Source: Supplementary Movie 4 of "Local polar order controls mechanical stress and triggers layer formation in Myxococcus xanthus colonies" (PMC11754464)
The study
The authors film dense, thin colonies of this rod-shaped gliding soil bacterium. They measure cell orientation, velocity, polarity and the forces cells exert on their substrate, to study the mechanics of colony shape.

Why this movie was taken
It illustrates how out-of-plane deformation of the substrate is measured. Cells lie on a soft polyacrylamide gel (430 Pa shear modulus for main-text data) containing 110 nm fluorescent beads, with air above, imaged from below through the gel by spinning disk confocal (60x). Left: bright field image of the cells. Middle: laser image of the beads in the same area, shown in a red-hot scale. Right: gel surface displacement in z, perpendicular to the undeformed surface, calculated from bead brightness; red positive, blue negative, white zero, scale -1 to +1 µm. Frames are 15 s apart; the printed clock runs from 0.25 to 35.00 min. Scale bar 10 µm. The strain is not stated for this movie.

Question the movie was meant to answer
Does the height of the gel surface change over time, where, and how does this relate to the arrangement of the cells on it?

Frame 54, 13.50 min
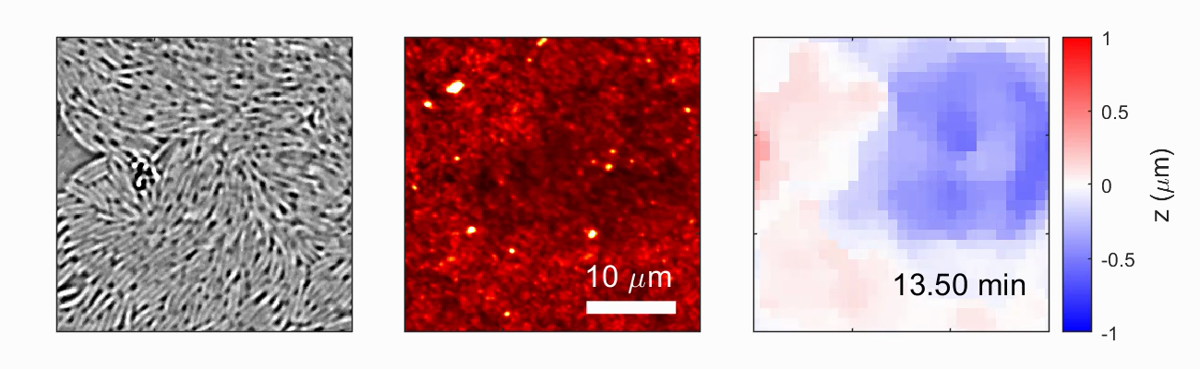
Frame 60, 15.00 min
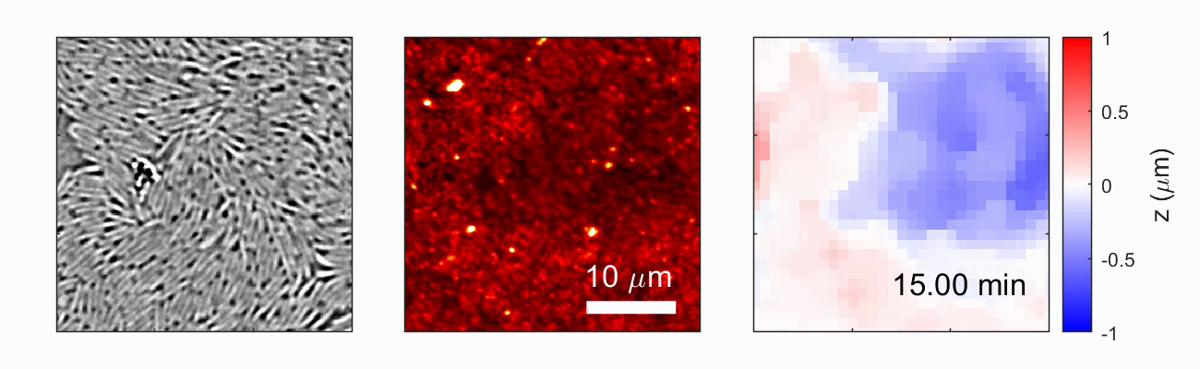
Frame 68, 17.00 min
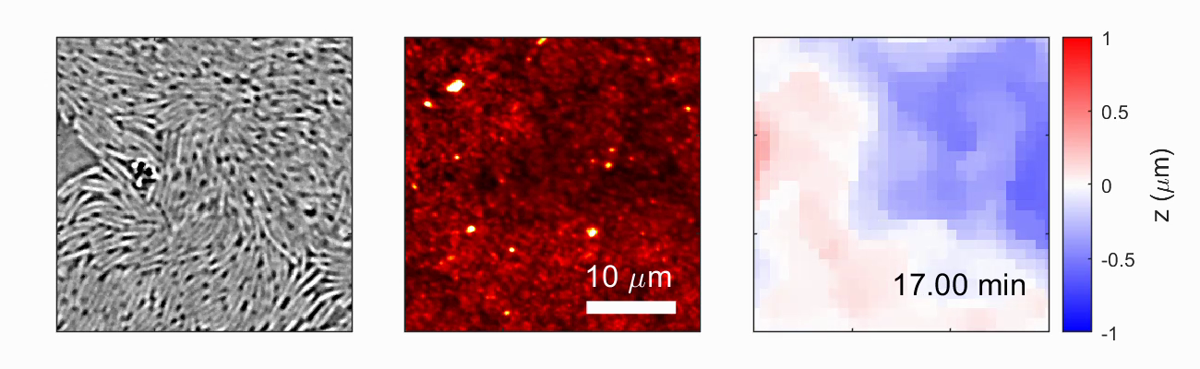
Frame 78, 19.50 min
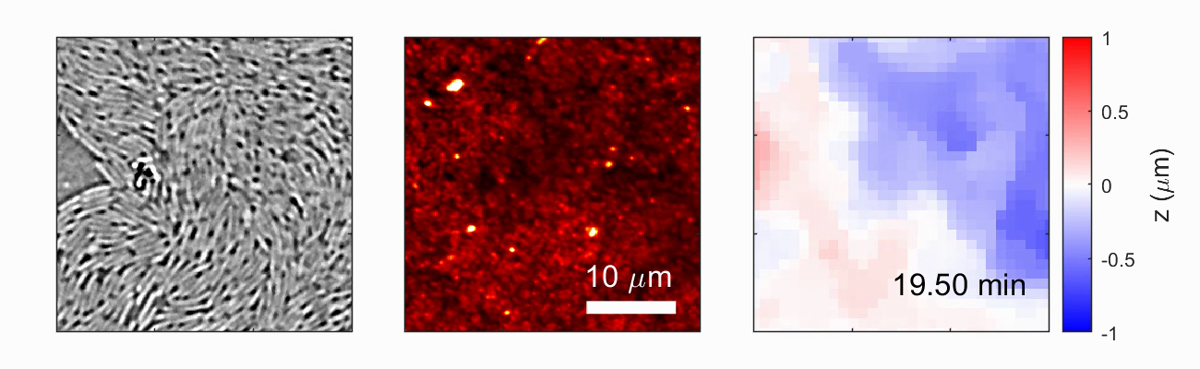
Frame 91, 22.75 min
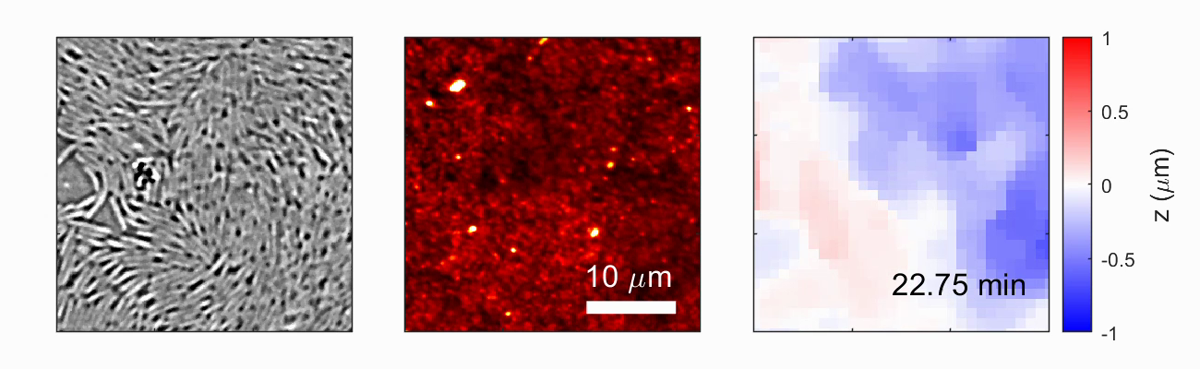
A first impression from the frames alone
A deep spot stays fixed to the gel for about 15 min while the cells above keep moving. Seen: from about 13.5 to 28.75 min the central spot near -0.5 µm holds almost the same position while the surrounding basin expands, splits and retreats and rods change orientation. Inference: load set only by mobile second-layer cells should drift with them. A stationary spot suggests a local soft place in the gel, a lasting trap for extra cells, or a brightness-to-height artefact near the bright beads. The notes treated it as second-layer load, so this qualifies their reading.

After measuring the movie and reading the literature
Stationary deep spot probably reflects uneven bead brightness
In one movie, a patch that looks deeper stays in place for about 17 minutes while the bacteria above it move on, but its extra depth disappears when I follow the glowing beads and allow for their uneven starting brightness, so it is more likely a flaw of measuring height from brightness than a dent in the gel.

Untested first: without raw images, the authors' code, a cell-free gel or a stiffness map, the cause of this spot cannot be settled. What follows concerns one spot in one movie.

Where a second layer of Myxococcus cells forms, the soft gel is pushed down and its beads dim. The first reader noticed a deep patch in that basin that did not travel with the cells. In the published height map it is there: about -0.5 µm, weakening to -0.40 to -0.45 by frames 106-115, 0.14 µm deeper than its surroundings, with a minimum at the same place in 69 frames between 50 and 118. The cells above decorrelate within a minute while a debris clump stays recognisable.

It is the strongest local contrast among 101 overlapping positions, but 12-26% of basin boxes are as deep, and it belongs to a wider fixed pattern: 7 of 7 frame pairs keep the basin's fine structure at zero shift (0.86-0.95), including two persistent shallow patches. A location-dependent sensitivity of the measurement would give this.

The method offers one. Height is the brightness change of 20-pixel boxes divided by one averaged slope. Dimming is larger where beads were brighter to begin with (-0.57 to -0.75), and the bead image slides about 0.65 µm. Bright beads just below the spot then make those boxes look too shallow: fixed boxes read -0.41, -0.35, -0.26 µm going down; boxes following the beads read -0.36, -0.33, -0.34.

With beads followed and fractional dimming used, the excess is 0.00 to +0.01 µm, spread 0.03-0.04; the basin itself stays visible. Injecting a 0.14 µm dent after averaging only checks the arithmetic.

Evidence against: my fixed-lattice version gives 35-69% of the authors' excess; masking bright beads alone leaves -0.046 of -0.058 µm; registered differences with masking leave -0.034; my map and theirs agree only moderately inside the basin (0.38-0.48); a single constant gain does not fit. I therefore put the artefact at about 70%, a truly thicker double layer at 20%, soft gel at 5%.

Fig. S24c shows the spot at 20 min without comment. None of three other movies opened has a continuous height map. Fig. S25 was read as caption only. The observation stands; of the reader's three readings, the brightness artefact is best supported, in a wider form than the bright beads alone; soft gel and trapping are not supported. Depth stays in the authors' double-layer band, so layer counts and the second-layer load are untouched.

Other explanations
1. Real, locally thicker double layer at a place that stayed covered (about 20%). For: depth lies inside the authors' double-layer band of about -0.2 to -0.6 µm; the spot comes and goes with the second layer; it is the strongest local excess of 101 positions. Against: cells turn over while the pattern stays at zero shift in 7 of 7 pairs; no excess in the registered ratio.
2. Soft place in the gel (about 5%). For: gel-fixed, visible only under load. Against: shallow patches are pinned too, no excess in the registered ratio. Stiffness untested.
3. Lasting trap for extra cells (about 3%). For: stays about 17 min. Against: does not reach the third-layer threshold of -0.6 µm; no fixed cells in bright field. Cell number at the spot was not counted.
4. Bright beads alone, the first reader's masking test: not sufficient. Masking alone leaves -0.046 of -0.058 µm in the lattice difference, so the spot does not vanish by that criterion; masking plus ratio leaves -0.014. Treated as a contributor to the best explanation.
5. Repeated frames: excluded, all consecutive frames differ.
About 2% is left for anything else.

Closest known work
PMC11754464 (opened, source): same data and method; shows the spot in one S24c panel. Left over: its stationarity and the bead-brightness check.
PMC8880377 (opened, passages): nearest other paper opened. Polyacrylamide with deliberately made micron-scale stiffness patterns, beads tracked after rigid registration. Same: local gel properties read out with beads. Differs: engineered patterns, animal cells, no height from brightness.
Not opened, seen as search abstracts: PMC7538907 (3D displacement by single-particle tracking in epifluorescence), PMC3762859 (error of 2D traction methods that neglect out-of-plane stress), PMC7556879 (growing biofilms deform hydrogels).
No paper on this specific artefact appeared in six searches, which match titles and abstracts only.

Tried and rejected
Pure bright-bead effect: masking alone barely changes the excess. One constant gain in the authors' z: the spot follows its ring to about -0.25 µm and then steps lower (slopes 1.49, 0.75, 1.74 in the three phases), though the ring is unevenly covered while the layer arrives and leaves. Bead brightness alone as cause of the authors' whole pattern: correlation too weak. Difference and ratio models fit the authors' whole map about equally (r 0.921 and 0.916; within the basin only 0.48 and 0.39), so their pipeline was not recovered. A first registration script failed and was replaced. Movie 1 beads could not be used for z.

